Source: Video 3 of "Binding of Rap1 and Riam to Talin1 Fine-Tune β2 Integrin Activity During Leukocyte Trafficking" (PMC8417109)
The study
The authors ask how talin1, an adapter protein that binds integrin tails, is brought to β2 integrins in leukocytes. They compare wild-type mice with mice whose talin1 carries a mutated Rap1-binding site (Tln1 3mut), mice lacking the Rap1 effector Riam (Riam-/-), and mice with both mutations, using intravital microscopy, flow chambers and other assays.

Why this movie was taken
It is one of four representative intravital recordings, one per genotype, of inflamed cremaster muscle 2 hours after TNF-α injection. The frames carry no genotype label; from the order in the caption (wild type, Tln1 3mut, Riam-/-, double mutant) this third file should be Riam-/-, but that is inferred. It is a single greyscale panel; no fluorescent marker is mentioned. The text says cremaster muscle venules were analysed. The printed clock runs from 00:00 to 24:55, but its unit is not stated (minutes:seconds or seconds:fractions). Scale bar 30 µm.

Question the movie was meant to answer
How do leukocytes behave in and around an inflamed vessel in a mouse of this genotype?

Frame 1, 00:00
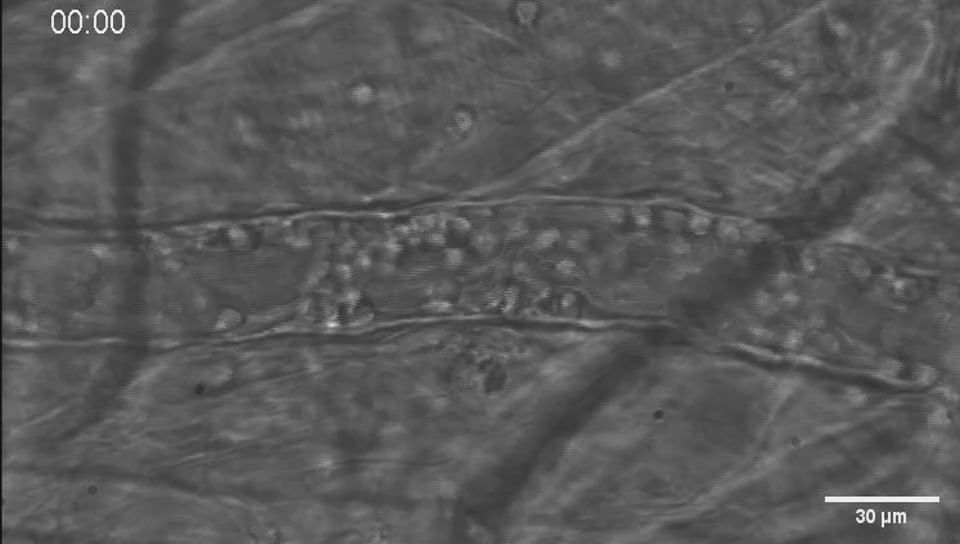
This is a cremaster venule about 30 µm wide, where circulating leukocytes, mostly neutrophils at this stage, are recruited into inflamed muscle. Two hours of TNF-α normally makes the endothelium display P- and E-selectin, which catch leukocytes and let them roll, and ICAM-1, which β2 integrins (LFA-1, Mac-1) grip once activated. That activation needs talin1 to bind the β2 tail. Active Rap1 can bring talin1 there by binding it directly or through Riam. If this is the Riam-/- animal, as the caption order suggests, the direct route remains, and the question is whether it suffices for slow rolling, arrest and exit.

The venule is already inflamed: many round cells of leukocyte size, unlabelled and seen by their refraction, line both walls and cluster over the lumen, some probably lying on the near or far wall. Red cells are not resolved individually, probably because they stream too fast. A single frame cannot separate rolling from arrested cells, so adhesion is still unproven. A few round cells lie outside the wall and may have emigrated, though they could be resident. The large granular cell just beneath the venule is probably a perivascular mast cell. The darker bands crossing the venule are probably smaller blood-filled vessels at another depth.

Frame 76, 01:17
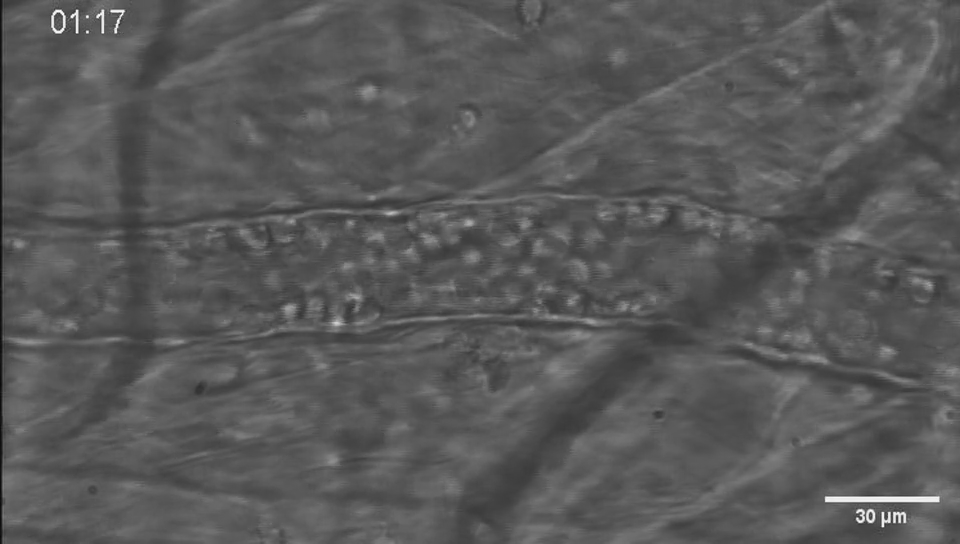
Leukocytes are rolling very slowly along this endothelium in one direction, probably with flow, while a few are held fast. Nearly all measurable movement runs from the narrower crossing vessel toward the broader one, so I take that as downstream; the tissue outside does not share it. The crowded row on the wall opposite the granular cell creeps about 1.5–2.5 µm by 01:17, while beyond the broader vessel one cell covers 16 µm in 37 clock counts.

The counts are probably video frames (about 25 per second), not seconds. The tissue twitches about every 15 counts, as regularly as breathing: roughly 100 breaths a minute at video rate, but an impossible four a minute if counts were seconds. This interval then lasts about 3 s, the row moves at 0.5–0.8 µm/s and the fastest cells near 10 µm/s. In other work, neutrophils on E-selectin and ICAM-1 roll at about 1.5 µm/s (PMC5098908), so this fits slow rolling, in which partly activated β2 integrins brake cells held by selectins.

Two cells beside the granular-cell wall do not move: one in the cluster upstream of the granular cell, one above its downstream side. Three seconds is too short to call them firmly adherent. If this is Riam-/-, some integrin braking probably remains. No wall crossing is visible.

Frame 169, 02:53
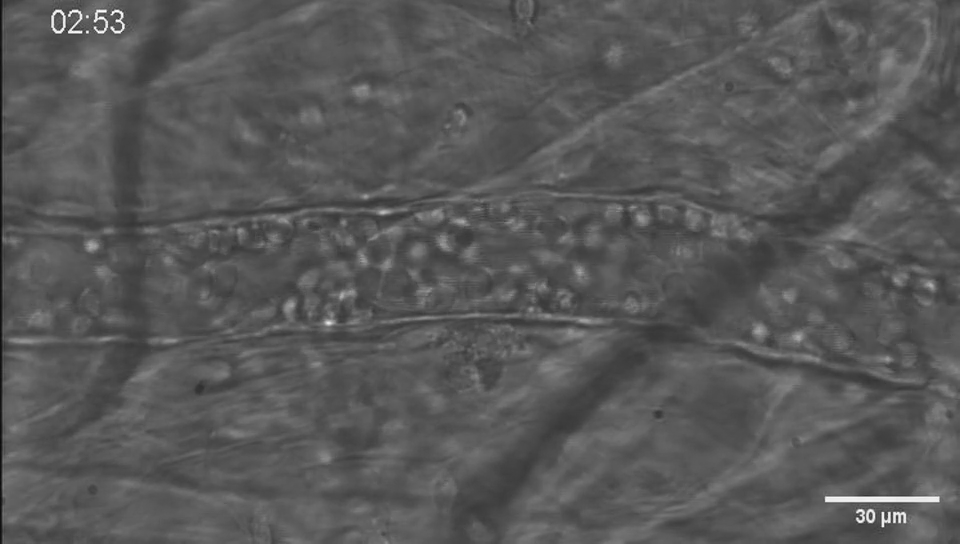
The venule keeps slow-rolling leukocytes moving downstream while a few stay fixed. Over these 96 counts (about 4 s if they are video frames) most tracked cells advance at around 0.6 µm/s and the fastest tenth at 3 µm/s or more. Beyond the broader crossing vessel, two cells near the granular-cell wall move 8–9 µm between about 01:20 and 02:38, or nearly 3 µm/s; a spot on the same wall does not move between 02:08 and 02:53. Near the narrower vessel, a cell by the opposite wall covers almost 8 µm in 34 counts.

Such different speeds side by side are expected when each cell's brake depends on how many selectin and integrin bonds it holds. In other work, talin1 extends β2 integrins enough for slow rolling, while arrest also needs kindlin-3. The row opposite the granular cell creeps only 1–2 µm, so it is strongly braked but not arrested. The fixed cell in the cluster and the one above the granular cell's downstream side stay in place. If this is Riam-/-, integrin activation probably persists without Riam; how much cannot be judged here.

Cells over the mid-lumen are replaced by others rolling in. No wall crossing is visible; the granular cell's changed look could be focus, so degranulation is not shown.

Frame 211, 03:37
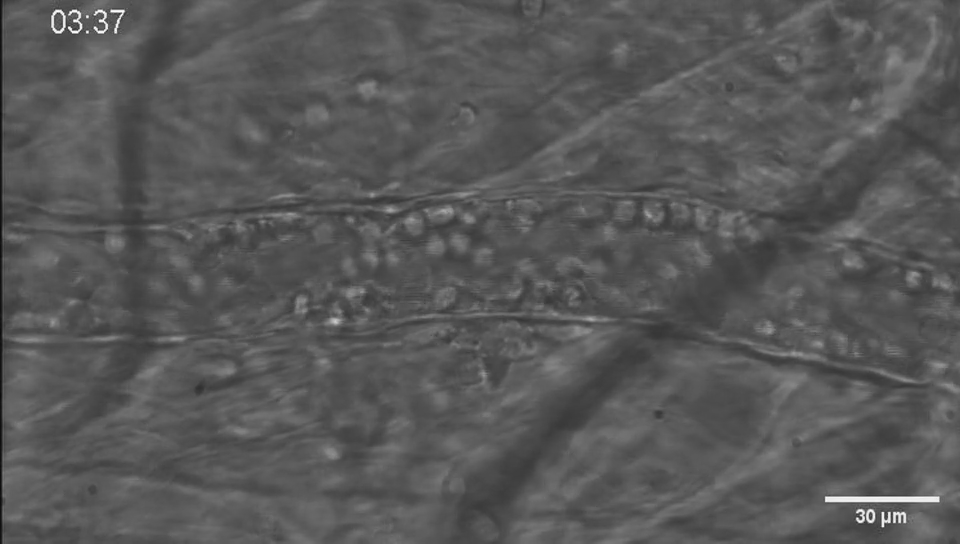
Leukocytes differ widely in how hard the endothelium holds them. In the row on the wall opposite the granular cell, just before the broader crossing vessel, neighbours keep their order and shift by only 0–2 µm in 44 counts, under 2 s at video rate. That is below about 1 µm/s: strong braking, perhaps brief pauses, but far too short a time to show arrest. Near the same wall farther upstream, another cell covers 13 µm in about 31 counts, near 11 µm/s, so it is probably held mainly by selectins, while the row probably also has β2 integrins engaged on ICAM-1.

Near the narrower crossing vessel, a bright cell by the opposite wall advances about 4 µm downstream, close to 2 µm/s. That speed fits slow rolling; crawling neutrophils in other work move near 10 µm a minute (PMC4007766), more than ten times slower.

The fixed cluster cell and the one above the granular cell remain. Beyond the broader vessel a cell over the lumen fades after about 03:15, and the mid-lumen looks thinner; cells may have rolled on or left focus. If this is Riam-/-, braking on β2 integrins probably does not strictly require Riam. No wall crossing is visible.

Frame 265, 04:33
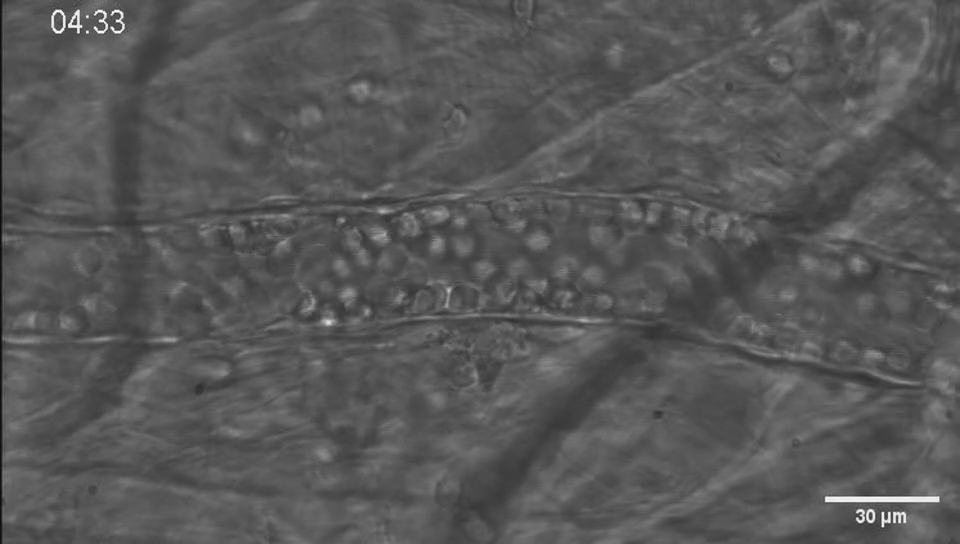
The granular-cell wall is collecting leukocytes, because cells rolling in from upstream slow behind others already held there. By 04:33 the row above the granular cell is nearly continuous. A new cell joins its upstream end from about 04:19 and two others edge downstream, while cells farther along shift by less than 1 µm and the fixed cell at its downstream end does not move. Slowing where neighbours sit fits integrin engagement strengthening as cells dwell on inflamed endothelium; crowding behind a held cell would look similar. If this is Riam-/-, this capture probably continues without Riam, though there is no wild-type rate here.

Slow rolling continues elsewhere. The bright cell near the narrower crossing vessel fades where that vessel crosses, but a cell of the same kind comes through at about 1 µm/s, so it probably kept rolling rather than detaching; a second follows behind it at about 2 µm/s. On the wall opposite the granular cell, another moves 8 µm in 40 counts, nearly 5 µm/s at video rate.

Cells over the mid-lumen have sharpened into focus, so their apparent gain is not secure. No wall crossing is visible.

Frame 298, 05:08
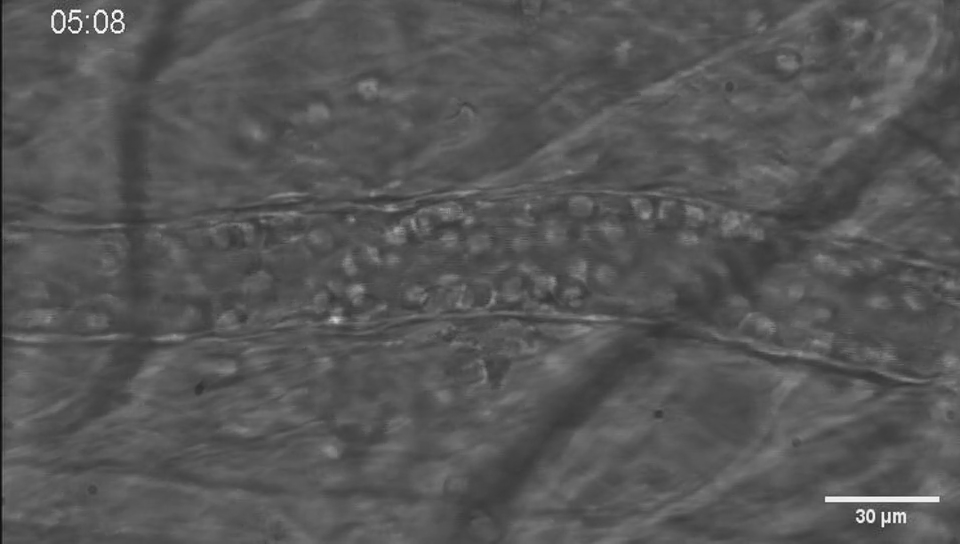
The venule holds the leukocytes it has gathered while others roll past. Over these 35 counts, about 1.4 s at video rate, the row above the granular cell edges downstream by up to about 2–3 µm at its upstream end, and its fixed cell and the one in the old cluster do not move. So short a stretch cannot show that the newly filled row is arrested; strongly braked slow rolling fits better for the cells still edging forward.

Around them, a cell over the lumen upstream of the granular cell covers nearly 9 µm in 28 counts, about 8 µm/s. One by the granular-cell wall just past the narrower crossing vessel moves 4 µm, and one beyond the broader vessel 5 µm, at 3–4 µm/s. All go downstream. Fast and slow cells sharing the same endothelium suggest that chemokine and integrin signals differ between cells, or that some have only just been captured. If this is Riam-/-, β2 integrins probably still brake many of them.

At the old cluster's edge a crisp cell turns broader and paler in place, which could be spreading or defocus. No wall crossing is visible.

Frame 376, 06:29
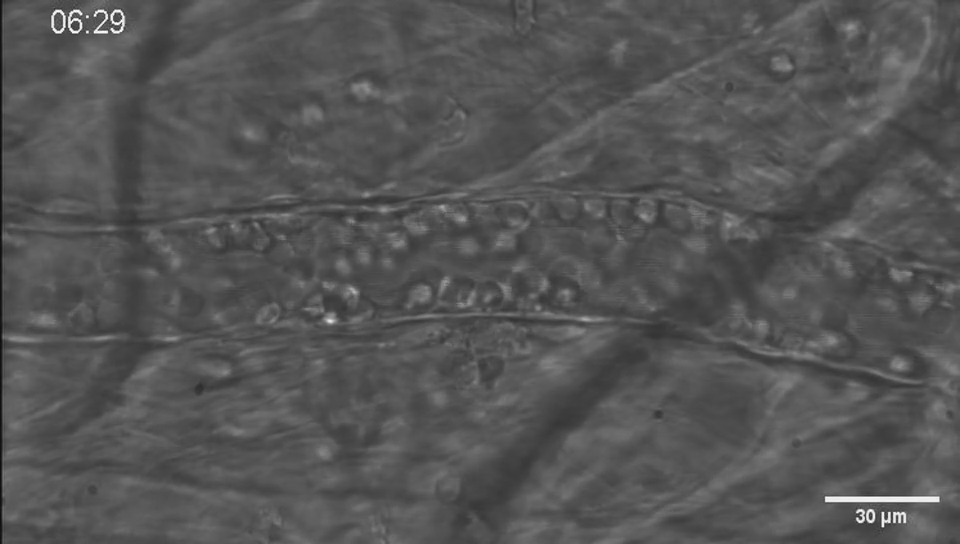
Leukocytes are slow-rolling downstream on several stretches at once, at speeds that fit selectin bonds backed by β2 integrins. Beyond the broader crossing vessel, a cell on the granular-cell wall advances about 9–10 µm between 05:12 and 06:27, close to 3.3 µm/s if the counts are video frames, while two spots on the same wall stay fixed. Between the narrower vessel and the old cluster, a cell on that wall advances roughly 8 µm, nearly 2.6 µm/s, and slows as it nears the held cells. Just before the broader vessel, others travel 14–16 µm at 4–8 µm/s.

These speeds are far above crawling, which in other work averages about 10 µm a minute (PMC4007766), so Mac-1-dependent crawling need not be invoked. If this is Riam-/-, enough talin1 probably still reaches the integrins to brake rolling, perhaps by direct Rap1 binding.

The fixed cells in the old cluster and above the granular cell keep their places, now for over 15 s since the start, which makes arrest more likely. The opposite row looks more continuous, partly through focus. No wall crossing is visible.

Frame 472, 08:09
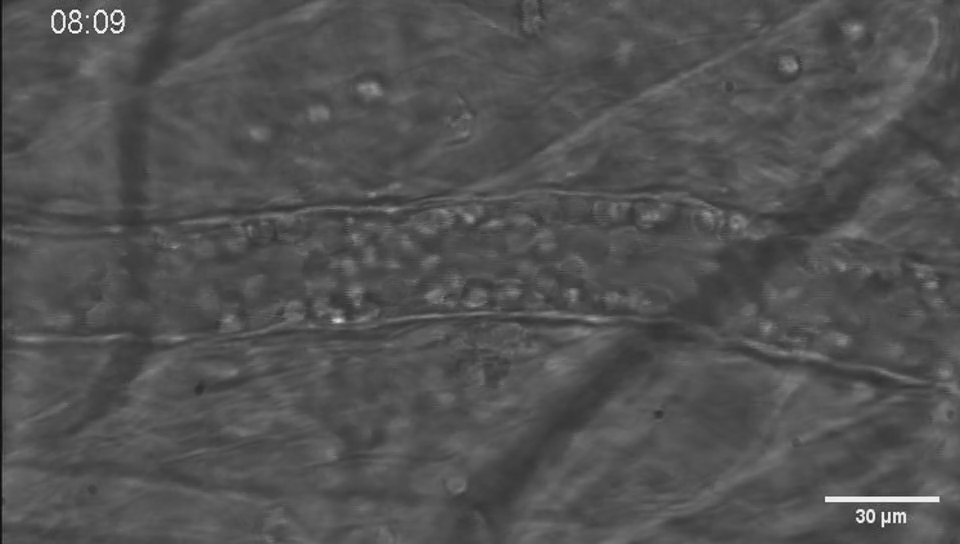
One endothelium is holding some leukocytes fast and letting others roll past them. The cell followed on the granular-cell wall beyond the broader crossing vessel moves another 9 µm by 08:07, about 2.3 µm/s at video rate, while two spots behind it on the same wall shift by no more than 0.6 µm, so the wall is not carrying it. It has slowed a little, as expected if more β2 integrins engage ICAM-1 while it rolls, though local shear could also change its speed.

Faster cells pass elsewhere: one over the lumen covers 15 µm at nearly 7 µm/s, and another upstream of the broader vessel 12 µm at about 11 µm/s. In other work, LFA-1 and Mac-1 both contribute to braking rolling cells on TNF-α-inflamed endothelium. If this is Riam-/-, that brake probably still works in many cells.

The cell that rolled in from the narrower vessel creeps on toward the old cluster and is close to stopping. The fixed cluster cell and the one above the granular cell persist, while the row between them rearranges. No wall crossing is visible, and most tissue cells hold their places.

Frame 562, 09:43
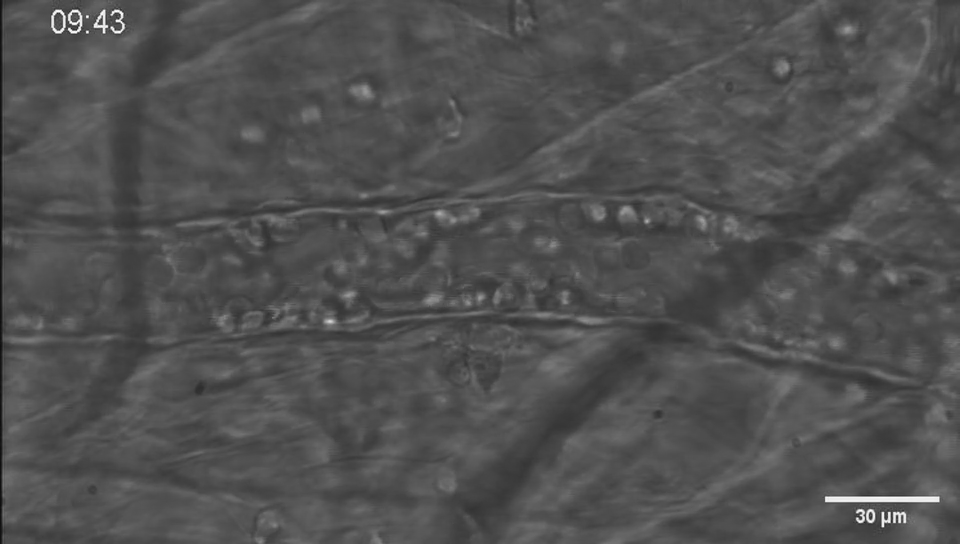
Leukocytes keep slow-rolling, a little more slowly overall, while some stay fixed. The cell followed on the granular-cell wall beyond the broader crossing vessel moves a further 4–5 µm by 09:28, about 1.5 µm/s at video rate, and reaches the edge of the view. Its speed has fallen by about half since it was first followed, which fits integrin bonds accumulating on the way to arrest, but arrest itself is not seen. A second cell rolls 8 µm along the same stretch by 09:41, while two bright spots there stay within 0.2 µm; they may be held cells or wall structure.

Between the narrower vessel and the old cluster, a cell by the granular-cell wall rolls 8 µm in about 31 counts and joins the cells already gathered there. On the opposite wall, one heading for the broader vessel moves 10 µm at about 3.6 µm/s. If this is Riam-/-, these cells still resist flow without Riam.

The fixed cells in the old cluster and above the granular cell have now held for over 20 s, strengthening the case for arrest. The granular cell's sharper bodies could reflect focus. No wall crossing is visible.

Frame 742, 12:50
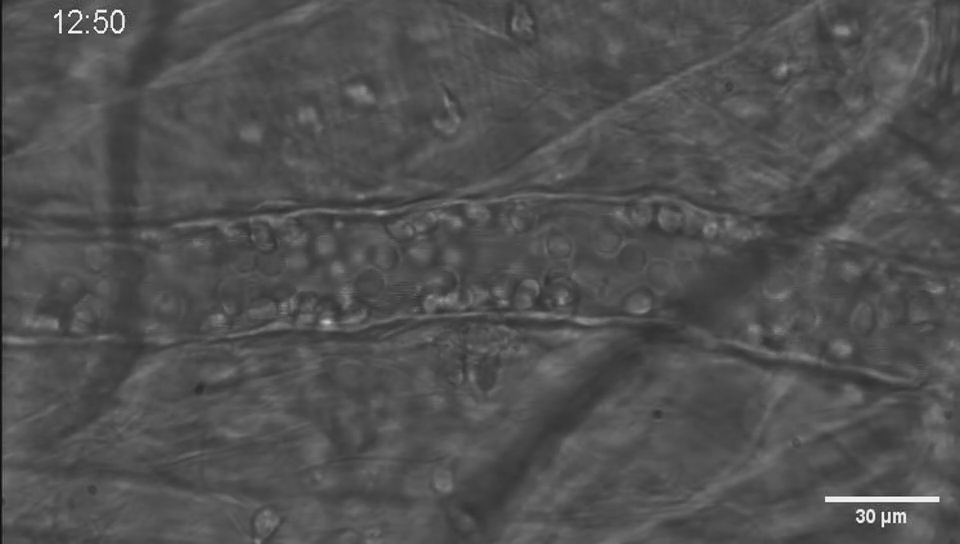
Leukocytes are slowing and queuing before the broader crossing vessel. On the wall opposite the granular cell, the rear cell of the row rolls about 10 µm downstream by 12:26, near 1.5 µm/s at video rate; those ahead move about 5 and 3.5 µm, and the foremost only 2.5 µm. Each moves less than the one behind it, as if progressively firmer β2-integrin bonds, or crowding by held cells, stop the queue.

Capture continues too. On the granular-cell wall just before that vessel, a round cell appears by 10:46 and creeps 7 µm by 12:48, slowing as it goes, so it is a slow roller rather than an arrested cell. Between the narrower vessel and the old cluster another cell over the lumen moves nearly 16 µm at about 2 µm/s. Cells also come in upstream of the narrower vessel.

The fixed cells in the old cluster and above the granular cell have now held for about 30 s, the span often required to score firm adhesion, so at least these two are probably arrested. If this is Riam-/-, slow rolling and some arrest both survive without Riam. No wall crossing is visible.

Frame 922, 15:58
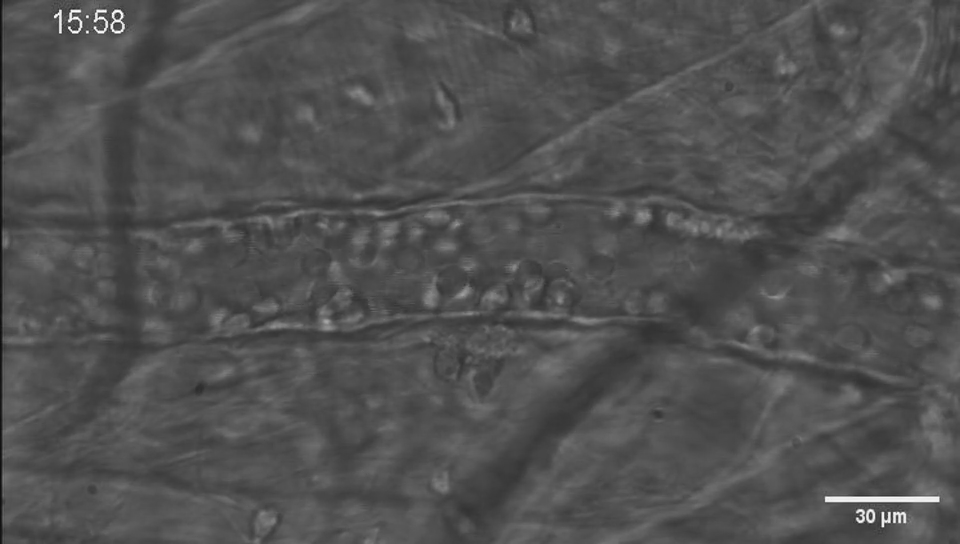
Leukocytes continue to slow-roll downstream, and more arrive from upstream. On the wall opposite the granular cell, one cell advances about 16 µm from above the old cluster and another about 16 µm toward the broader crossing vessel, both near 2.5 µm/s at video rate. Beyond that vessel, rounded cells over the lumen move only 3–6 µm, mostly below 1 µm/s, while fixed spots on the wall do not shift. Movement along the vessel in one direction points to flow pushing cells whose bonds form and break, rather than to guided migration.

The cell just before the broader vessel on the granular-cell wall creeps about 5 µm in 188 counts, roughly 0.7 µm/s. That is about half its earlier pace, so it is being braked more strongly but has not arrested. Upstream of the narrower vessel, a new group rolls in along the opposite wall from about 14:00. If this is Riam-/-, capture and integrin braking probably do not require Riam.

The opposite row near the broader vessel looks beaded at about 3 µm spacing, too fine for one leukocyte per bead, so its outline does not count cells. The cell fixed above the granular cell holds. No wall crossing is visible.

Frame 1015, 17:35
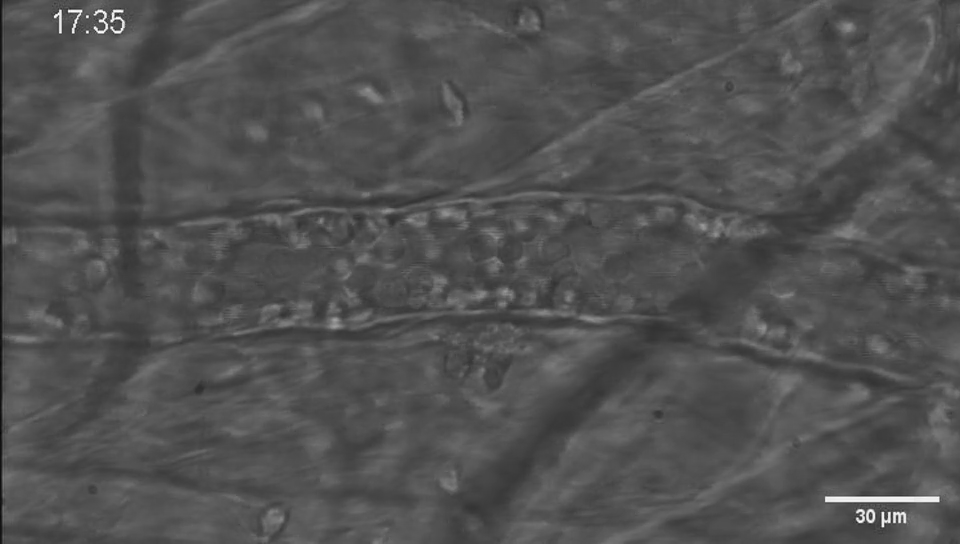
Fresh leukocytes are rolling into the venule from upstream. On the stretch before the narrower crossing vessel, three cells along the opposite wall and over the lumen advance 10–15 µm by 17:35, at 3–4 µm/s if the counts are video frames. They are faster than most cells downstream, consistent with recent capture on selectins and few integrin bonds so far. Over the granular cell, a rounded cell in the lumen moves 10 µm at about 2.7 µm/s. All go with the others, so flow is the simplest cause of the shared direction.

Near the broader vessel, a cell on the opposite wall rolls into the back of the slow row by about 16:50, and a new one appears on the granular-cell wall from about 17:00. If this is Riam-/-, recruitment as far as slow rolling probably continues without Riam.

The cell above the granular cell's downstream side still has not moved since the start, about 42 s at video rate, so it is firmly adherent. The one in the old cluster is no longer clearly recognisable from about 16:40; crowding or focus may hide it. The fragmented outlines late in the interval coincide with a focus change and do not show activation. No wall crossing is visible.

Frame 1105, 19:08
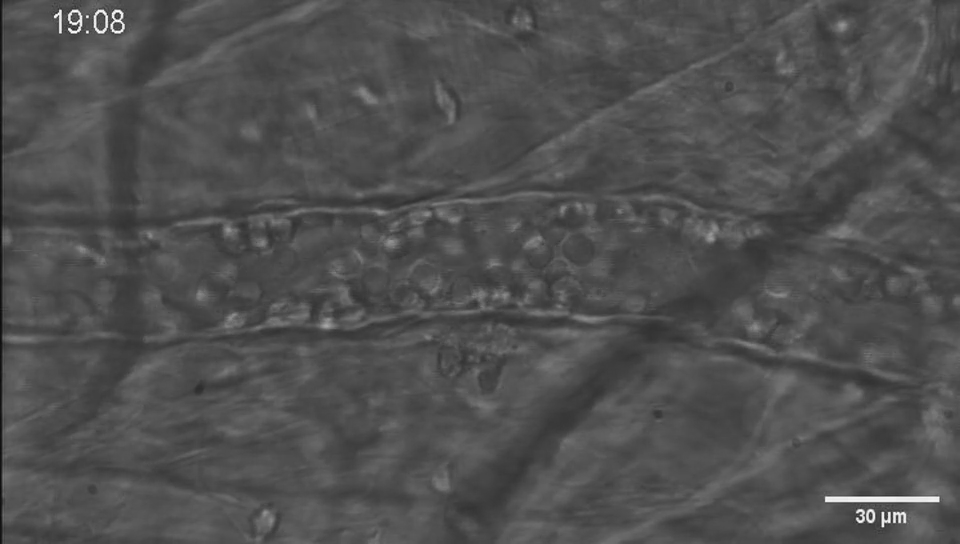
Leukocytes on the same wall are rolling at different speeds, depending on how firmly each is bound. Between the narrower crossing vessel and the old cluster, neighbours on the wall opposite the granular cell creep at most 1.5 µm from 18:07 to 19:06, about 0.6 µm/s at video rate, while a cell farther upstream rolls 5 µm at about 2.5 µm/s toward them. They are therefore strongly braked rather than arrested. Faster cells also pass: one on the opposite wall above the granular cell covers nearly 12 µm at over 4 µm/s, and another beyond the broader vessel about the same distance at 5 µm/s.

This spread is expected from rolling on selectins with a varying number of extended β2 integrins. If this is Riam-/-, the slow end of the range suggests that integrins still engage without Riam, although the movie has no label for integrin state.

Near the broader vessel, the cell on the granular-cell wall that appeared from about 17:00 keeps creeping and slowing, while another farther along is no longer distinct and may have detached or left focus. The firmly adherent cell above the granular cell still holds. No wall crossing is visible.

